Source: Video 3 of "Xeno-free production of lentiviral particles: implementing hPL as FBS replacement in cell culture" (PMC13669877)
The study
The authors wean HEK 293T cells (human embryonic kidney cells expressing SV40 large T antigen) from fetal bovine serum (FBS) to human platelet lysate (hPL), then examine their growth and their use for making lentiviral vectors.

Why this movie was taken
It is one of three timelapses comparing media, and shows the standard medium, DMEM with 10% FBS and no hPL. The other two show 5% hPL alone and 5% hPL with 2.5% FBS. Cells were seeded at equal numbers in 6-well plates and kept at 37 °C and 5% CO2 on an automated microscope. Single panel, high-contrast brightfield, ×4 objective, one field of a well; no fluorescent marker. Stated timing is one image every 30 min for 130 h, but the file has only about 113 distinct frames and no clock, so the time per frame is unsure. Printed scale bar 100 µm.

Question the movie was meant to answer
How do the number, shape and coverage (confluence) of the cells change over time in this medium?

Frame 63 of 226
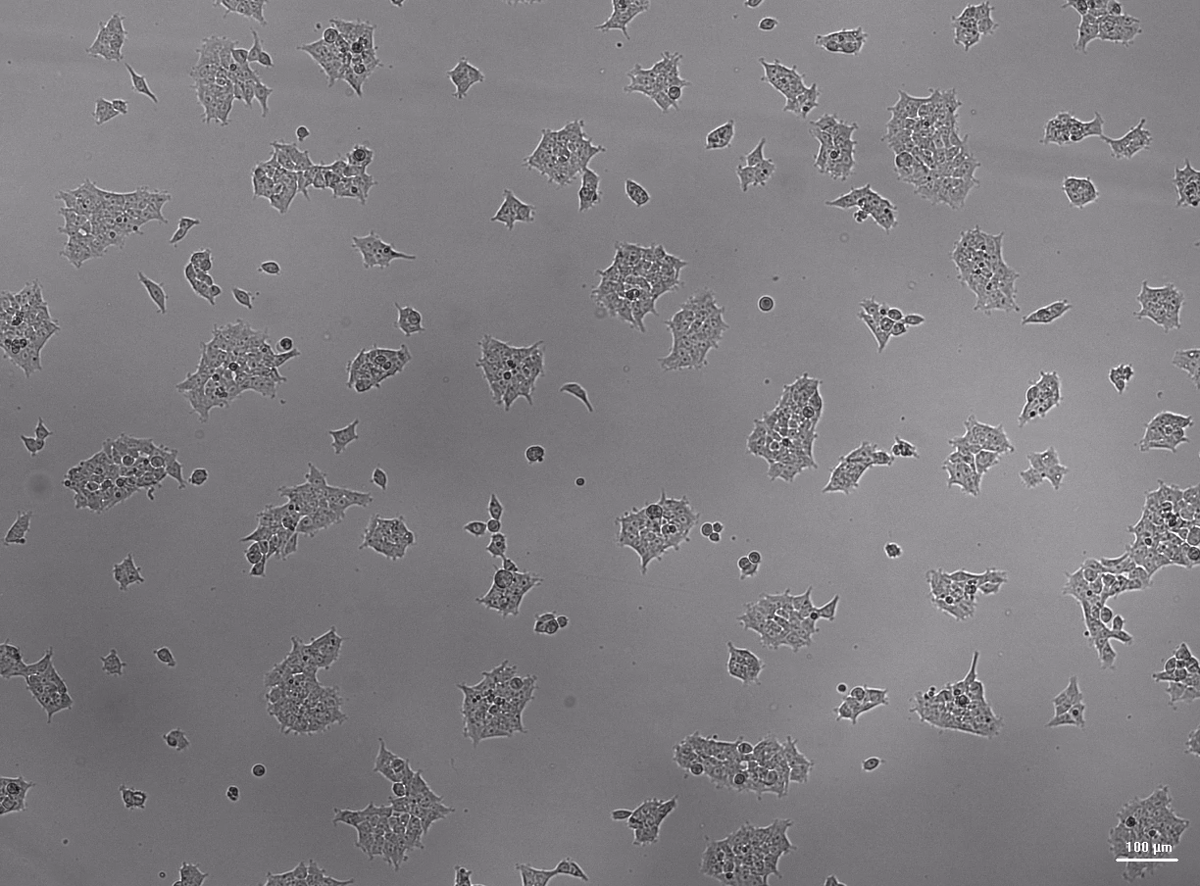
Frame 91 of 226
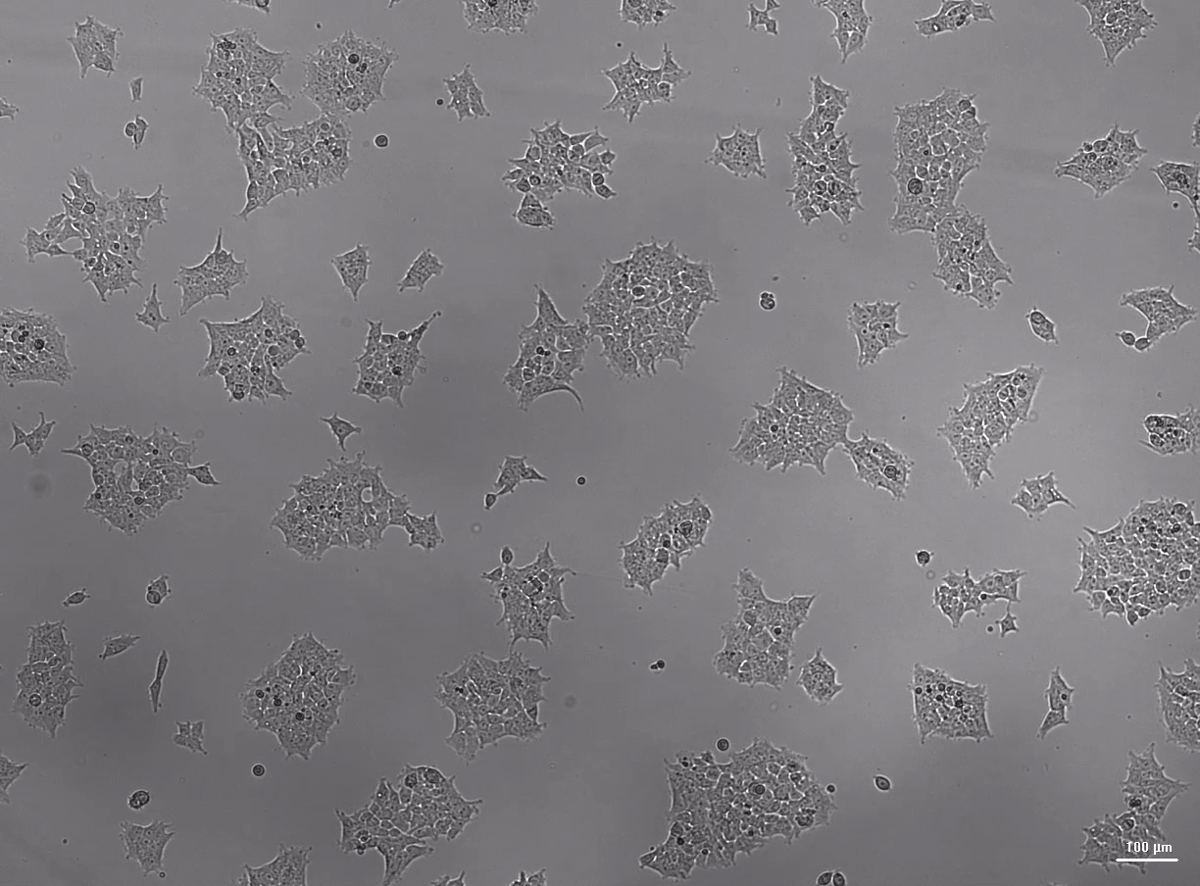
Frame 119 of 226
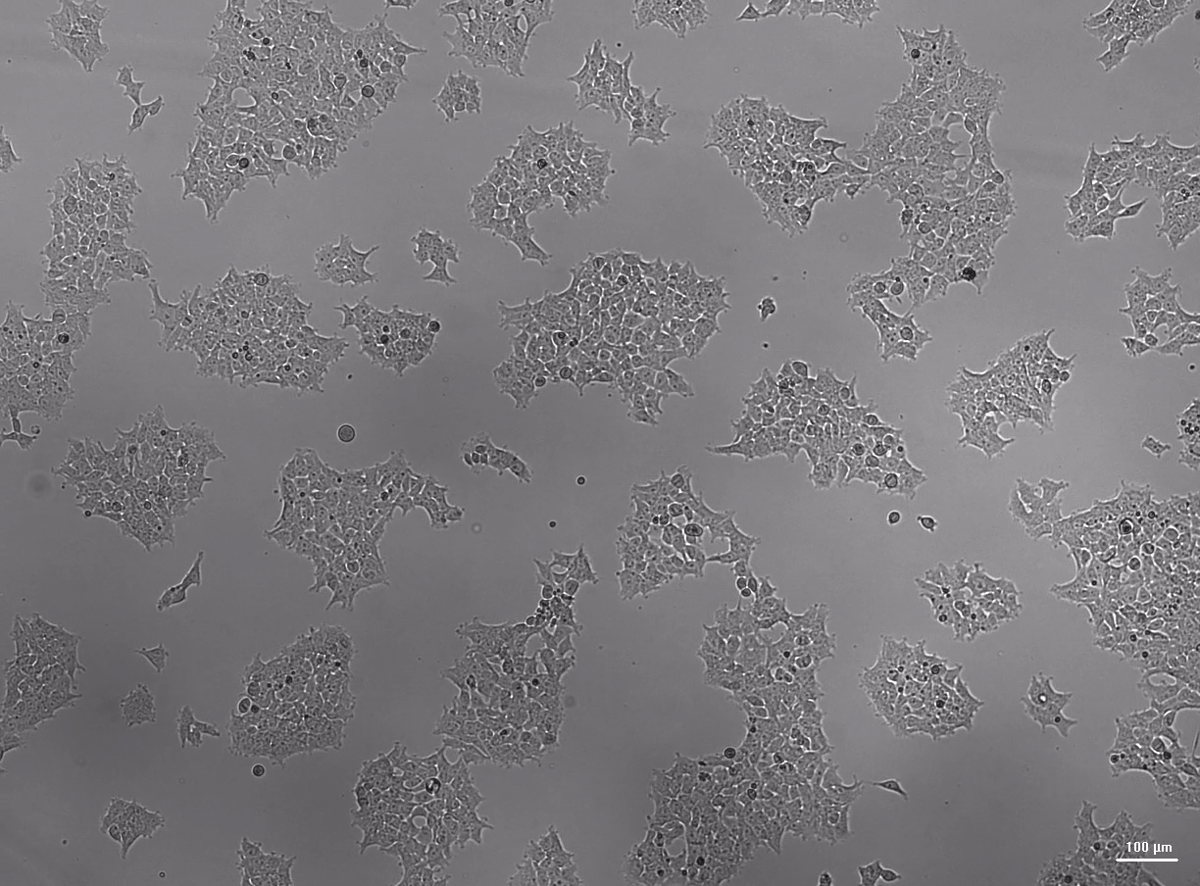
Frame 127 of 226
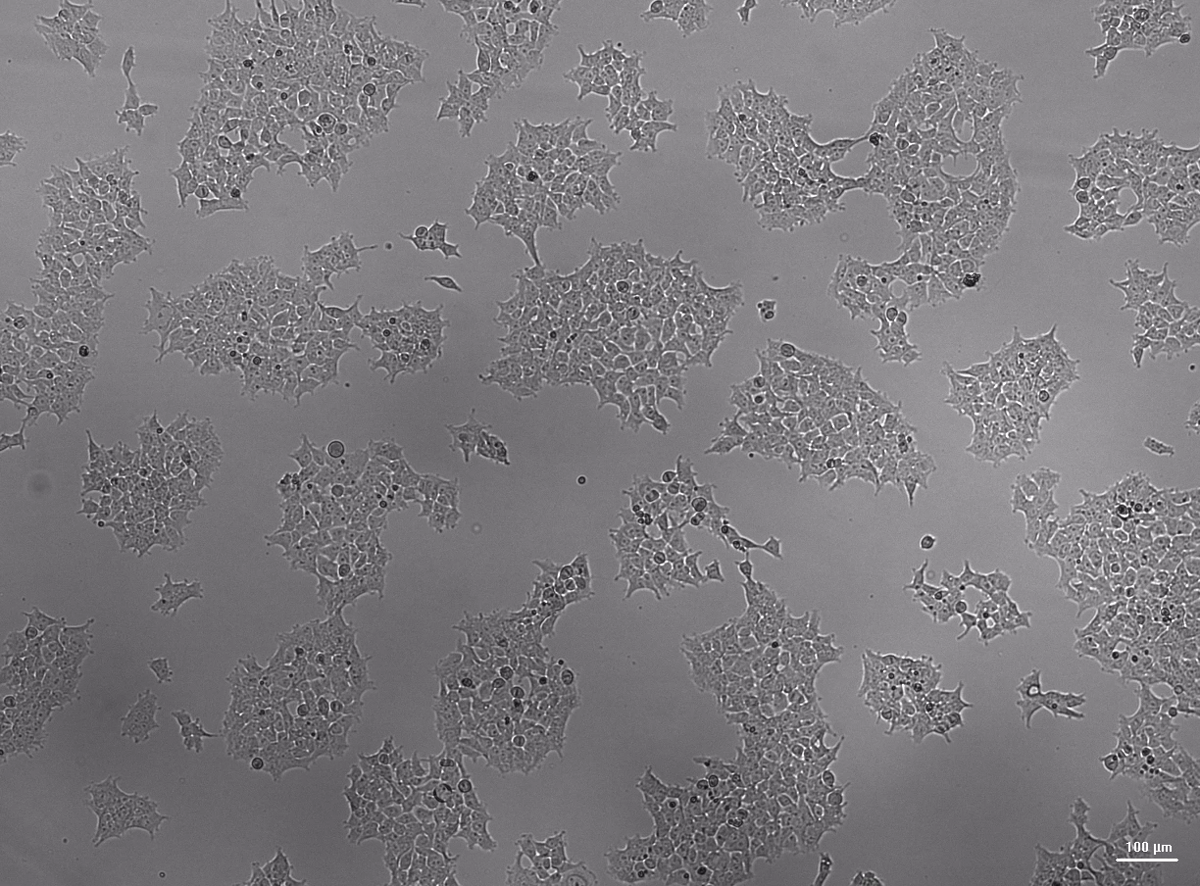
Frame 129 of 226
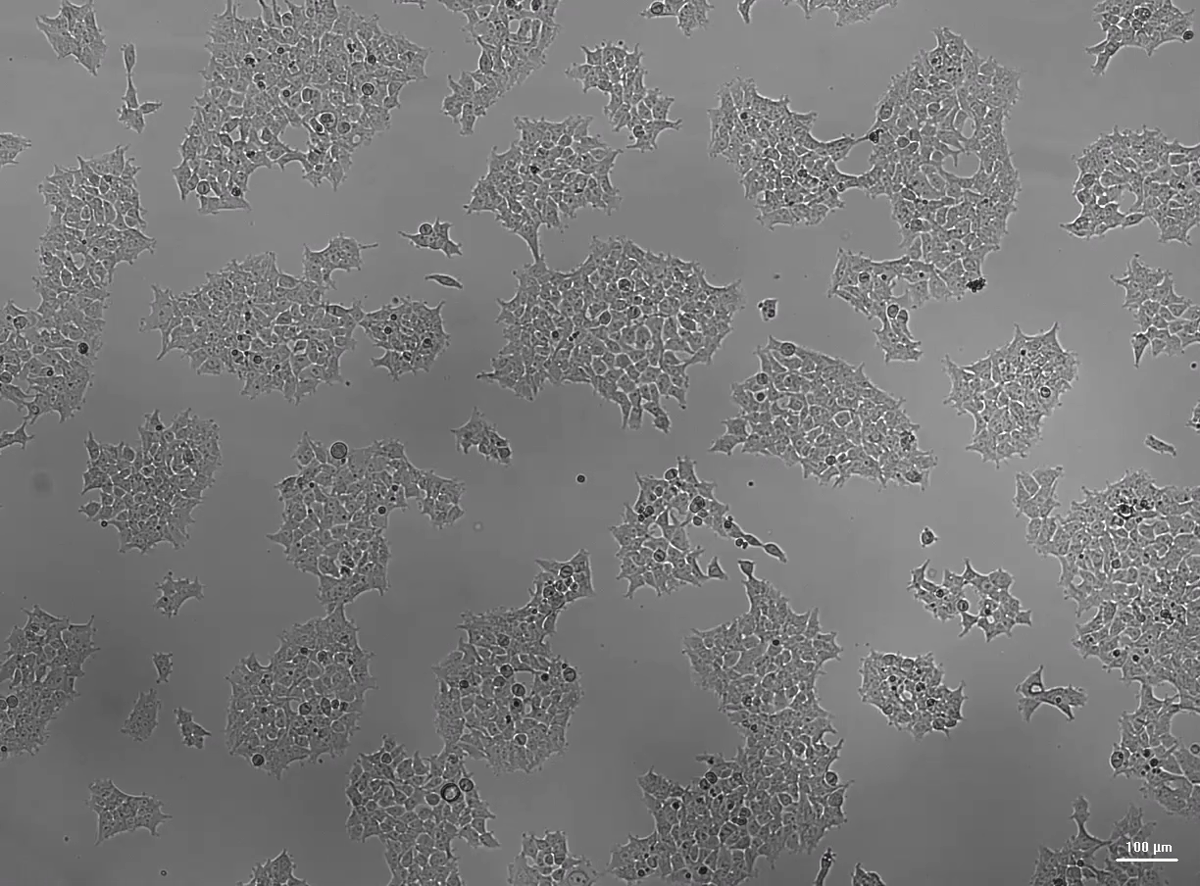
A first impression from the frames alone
Most visible cells of an island round up together, then flatten again. Seen: at frame 77 the island is spread with pointed corners, at 84 it is a grape-like cluster of rounded, bright-edged cells, and by 90 it is flat and spiky again. The left island shows several rounded cells together at 77 and is flatter again later. Nearby colonies sampled at the same frames do not all round, so a well-wide disturbance is unlikely. Inference: this could be near-synchronous mitosis in a clonal island, or a contraction pulse spread through junctions that briefly overcomes adhesion to plastic. The two have different consequences: the first gives a burst of new cells, the second does not, and repeated contractions could prepare the island's later hollowing.

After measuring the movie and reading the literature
Several cells of an island round up, staggered
A small island of human kidney cells looked as if it balled up and flattened again, but the images in between show cells rounding one after another over about four images, at least some of them to divide, and nothing shows that this is more than coincidence.

What could not be tested comes first. Nuclei could not be counted before and after, no marker reports actin or chromatin, and the paper's figures could not be opened. Synchrony and mechanism are therefore untested.

The first reader saw a HEK 293T island spread at frame 77, grape-like at 84 and flat at 90. Each image is held for two frames, giving eight images from 77 to 91. Coverage doubles in about 39 images, so if the 30 min interval holds the episode lasts about 3.5 h (inference).

The cells do not round as one. In the right island about seven round or retract, starting at 79, 81 or 83, while cells along the top stay flat. Two of seven carry a metaphase-like bar at 83, and one of these is two touching daughters at 85, flat by 87. In the left island five are round at 77; one has a bar and another is followed by a likely daughter pair at 79. So 4 of 12 rounded cells show a sign of division, and 1 of 12 is followed from bar to daughters. Eight of 12 show none. At this interval a bar is easily missed, but the gap lowers confidence and leaves room for neighbours that retract without dividing. The outer outline keeps its area from 75 to 83, against a strong whole-island contraction, although that mask fills internal gaps.

Is the clustering special? By a rounding proxy the two islands peak at the 94.5th and 97.8th percentiles of 458 island-frames, and 16 of 35 islands have a comparable excursion. A model of independent mitoses gives five or more round cells at once in 7-35% of 14-cell islands. Of eight other islands viewed at their peak, about one reaches five and another four. This is compatible with chance but too small to demonstrate it, and it lies below the model's prediction for its mixed sizes. A slight rise in the mean proxy at 79 is a weak point for a field-wide effect. Neither other movie shows a clear repeat.

The right island is not visibly one clone, since a doublet joins it at 57-63. The nearest opened paper uses the same rounding to mark division and shows synchronous early divisions in stromal colonies; mitotic loss of matrix adhesion is known. The source text and supplement read do not mention it.

Verdict: transient rounding is real, partial and staggered. Mitosis is shown for some cells and likely for most; synchrony and a contraction pulse are not shown. Ordinary.

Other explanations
1. Contraction pulse through junctions as main cause: about 10%. For: gaps open at 79-83, 5 of 7 right-island cells lack a bar and one is wedge-shaped. Against: outer outline area unchanged, flat cells among round ones, divisions in both islands.
2. Synchrony of related cells beyond chance as a contributor: about 15%, untested. Relatives' cycles correlate in other cells. Against: a doublet born at 43-45 joins this island at 57-63, and lineage is lost at the jump near frame 34.
3. Dividing cells loosening interphase neighbours, as a minor part: about 25%, inferred from the retracted non-bar cells.
4. Dead or loose cells on top: about 5% as main cause. Small dark bodies are present, but most round cells rejoin the sheet.
5. Field-wide disturbance or focus: about 5%. Mean deviation across islands is slightly raised at 79-85 (0.018, 0.008, 0.011, 0.005; the 79 value is the highest from 69 to 95), which counts mildly for it; most islands in view remain flat. Contributions 2 and 3 can overlap with the main explanation.

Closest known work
Nearest: PMC13473582 (passages opened). Human bone marrow stromal colonies from single cells; bright spherical rounding is used as the mark of mitosis and early divisions are more synchronous than independent branching predicts. Same: clustered mitotic rounding in small colonies. Differs: tracked clones, primary cells that lie far apart, a statistical test. Left as new here: only that two HEK 293T islands show several rounded cells within about four images, with no synchrony shown.
PMC7018508 (passages opened): cycle lengths correlate up to second cousins. Differs: lineage trees, no island rounding.
PMC10104879 (passages opened): mitotic cells, mainly HeLa, weaken matrix adhesion and strengthen adhesion to neighbours; accounts for rounding without leaving the island.
PMC9106588 and PMC9822260: search openings only, not opened.

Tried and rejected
Template matching for round cells marked debris and missed mitotic cells (first version gave no output). Outline area is noisy because neighbours join and the mask fills gaps. A one-instant binomial gave 0.0003-0.017 for five or more round cells in 13-16; it speaks against chance for one chosen island and instant, but the event was picked from many, so a time-window simulation was used. That simulation's mixed-size prediction looks too high against the 8 islands viewed, so 'about as often as chance' was withdrawn. Cell counts before and after, and clonality, could not be established.

